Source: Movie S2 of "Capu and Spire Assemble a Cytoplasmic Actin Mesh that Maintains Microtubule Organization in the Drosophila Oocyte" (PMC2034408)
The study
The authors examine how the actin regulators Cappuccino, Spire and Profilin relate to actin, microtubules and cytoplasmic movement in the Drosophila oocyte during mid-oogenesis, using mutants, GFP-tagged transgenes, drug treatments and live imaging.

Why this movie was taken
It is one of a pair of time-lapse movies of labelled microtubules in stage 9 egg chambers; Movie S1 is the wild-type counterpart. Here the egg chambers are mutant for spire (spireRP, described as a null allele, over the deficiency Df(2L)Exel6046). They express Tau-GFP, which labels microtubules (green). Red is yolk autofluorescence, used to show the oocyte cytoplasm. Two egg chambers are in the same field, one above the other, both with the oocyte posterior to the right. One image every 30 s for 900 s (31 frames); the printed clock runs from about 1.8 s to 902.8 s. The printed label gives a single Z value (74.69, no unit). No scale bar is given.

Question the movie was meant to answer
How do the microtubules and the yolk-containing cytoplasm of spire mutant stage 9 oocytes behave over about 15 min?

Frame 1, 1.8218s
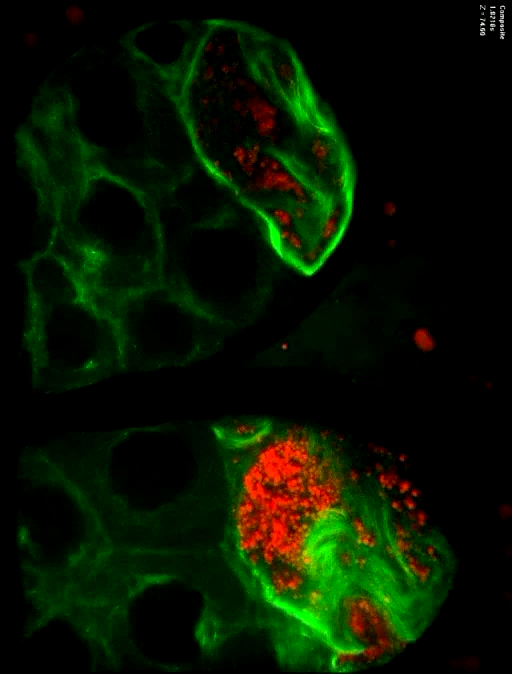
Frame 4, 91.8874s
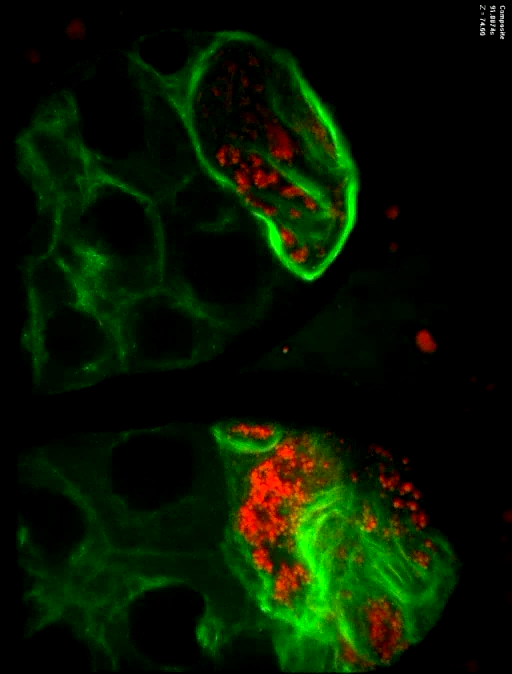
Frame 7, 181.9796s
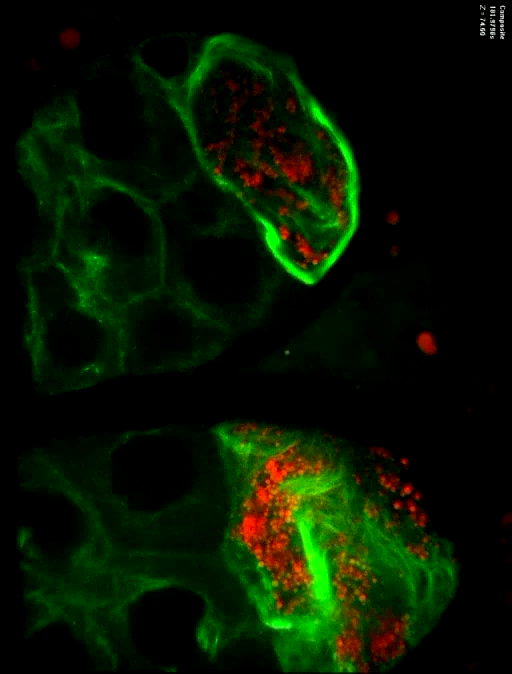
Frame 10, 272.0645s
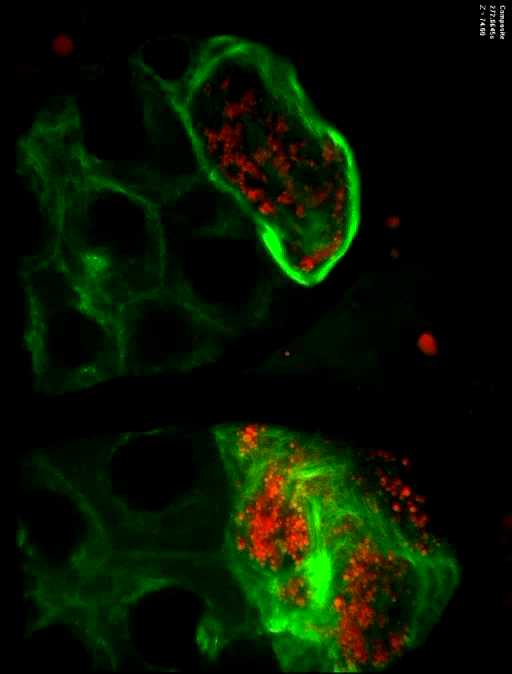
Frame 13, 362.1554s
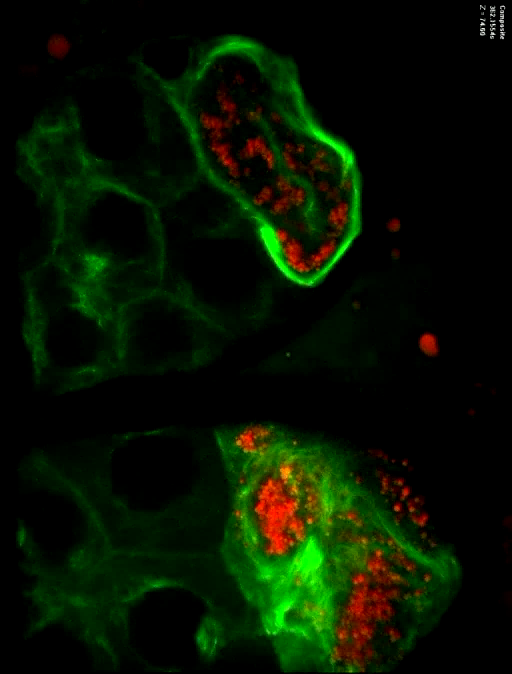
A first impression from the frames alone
Successive bundles seem to root at one persistent cortical site. The interior bundles keep changing form, yet many converge on the same anterolateral region. These are the starting cortical bundle (frames 1-3), the lower end of the rod (about 6-8), the base of the spike and cup (about 13-19), one limb of the zigzag (20-23) and the final long tract (24-31). The notes treat them as separate shapes. Inference: a local anchor or microtubule-organising patch survives without Spire. Flow would then redraw only the free ends, and the patch would seed each new bundle. A stagnation point in the flow that collects filaments is the main alternative.

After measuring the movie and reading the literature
Microtubule bundle feet slide along egg's front cortex
In one fly oocyte lacking Spire, a stretch of the front edge stayed rich in microtubules for 15 minutes, but all three bundle contacts that could be followed there shifted along the edge, so they were not rooted at one fixed spot.

Anchoring cannot be tested here: there is no minus-end marker, no z-stack and no ablation. What can be tested is whether the contact points stay in one place, and they do not.

The first reader proposed that one cortical patch survives without Spire and seeds every bundle in the lower oocyte. The brightness behind the idea is real. On the front edge facing the nurse cells, a point near (300,631) is in the brightest tenth of the oocyte in 31 of 31 frames, with or without drift correction. Steady light from the cell beneath may add to this.

The single root fails. Unrolling the front edge into a kymograph shows three bundle feet that can be followed, and 3 of 3 shift in the same direction along it. One lies in a recess where a nurse-cell partition appears to meet the oocyte; it is almost still for about three minutes, then creeps about 26 px by frame 24. The others slide about 50 and 24 px. Re-tracking with three band widths, with and without drift correction, gave the same answer in 6 of 6 settings. The saturated end of the bright rod stays 27-37 px from the cortex in frames 5-12, and the late tract simply lies along the edge. Against a simple sliding rule, a late bulge moves the opposite way and one short feature hardly moves.

The wild-type front is also permanently bright, but its clumps stay put: the drift-corrected pattern still correlates 0.81-0.91 after 30 frames, against -0.22 to 0.20 in the lower spire oocyte. The second spire oocyte could be judged only by eye. This is one oocyte against one.

The best reading is a broad, ordinary microtubule-rich front over which streaming bundles shift, with temporary holding in a recess (inference, 0.6). The cause is unproven. Yolk moves on average the same way as the feet (13 of 17 steps), but step sizes do not correlate (r=0.15). A stagnation point is weakly supported, with a flow sign change in 3 of 5 time blocks.

The source paper already says that mutant microtubules move with the flow and are washed to the cortex while wild-type ones are fairly static. Its six figures show no time course of contact points; Fig 2G agrees with a bright front in spire. Stable cortical foci and waves in anchored beds are known elsewhere. What is left as new is small: measured shifting of contact points in one oocyte, and the question whether attachments truly move.

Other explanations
1. One fixed anchor or organising patch seeding every bundle (reader's reading): 0.08. For: permanent bright point; foot A nearly still in frames 6-12. Against: 3 of 3 feet shift, B and D begin elsewhere, rod ends 27-37 px short, recess dim (81) in frame 1. Markers untested.
2. Several cortical attachments that move, or a bending wave in an anchored bed: 0.15. For: slanted tracks robust to band and drift; travelling waves known in later streaming. Against: one optical plane and 30 s steps cannot tell a moving attachment from a moving crossing point.
3. Stagnation point gathering filaments: 0.15. For: inner green speed 2.5 px/frame at s=120 versus 3.5 at s=0; tangential flow changes sign at about s=127-167 in 3 of 5 time blocks. Against: small dip; flow points away from the site along the wall; one-way flow in frames 7-13, when foot A is steadiest.
4. Recess or nurse-cell junction traps the end of foot A: 0.35 for foot A only, compatible with the main reading. For: foot A sits where a nurse-cell partition appears to meet the oocyte. Against: 1 foot in 1 oocyte; z-shape unknown.
5. Artefact: drift rejected. Neighbouring-cell light (70-89) raises the hotspot minimum but cannot make the foot tracks.

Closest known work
Nearest: PMC2034408 (opened), the same movie. Same: microtubules in spire oocytes move with flow and align near the cortex, wild type fairly static. Left as new: a measured shift of cortical contact points (3 of 3 feet, one oocyte), a permanently bright front stretch, and loss of cortical pattern memory.
PMC4943857, Patronin/Shot foci (opened, passages): many cortical foci hold stable minus ends and produce the cortical microtubules. Differs: not one patch; my keyword search found no spire or cappuccino passage.
PMC13622435, travelling waves (opened, passages; preprint): waves move through cortically anchored microtubule beds. Differs: Jupiter-GFP, later-stage streaming.
PMC7616086, swirling instability (opened, passages): theory with filaments clamped at fixed points. Differs: model only.
PMC13648917, Spire and Myosin V (opened, passages): states that loss of the mesh gives kinesin-driven microtubule rearrangement and fast streaming. Differs: no contact tracking.
PMC4580948, cortical nucleation model (not opened; search abstract): a gradient of cortical nucleation reproduces the wild-type array.

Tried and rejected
Narrow ±10 px kymograph: missed the outward recess, replaced by wider bands. Drift as cause: rejected. Foot-flow correlation as proof of dragging: fails for yolk, r=-0.03 and 0.15, although the flow code recovered imposed 3, 6 and 9 px shifts exactly. Local speed as a stagnation test: weak, because a nurse-cell control window also reads 0.6-1.0 px/frame. Track C: too short. Upper oocyte: redrawn line still leaves the cortex, and its lag-30 correlation ranges from -0.14 to 0.35 with band width, so no number is claimed. My earlier statement that foot B ran opposite to the others was wrong: A, B and D all move the same way.

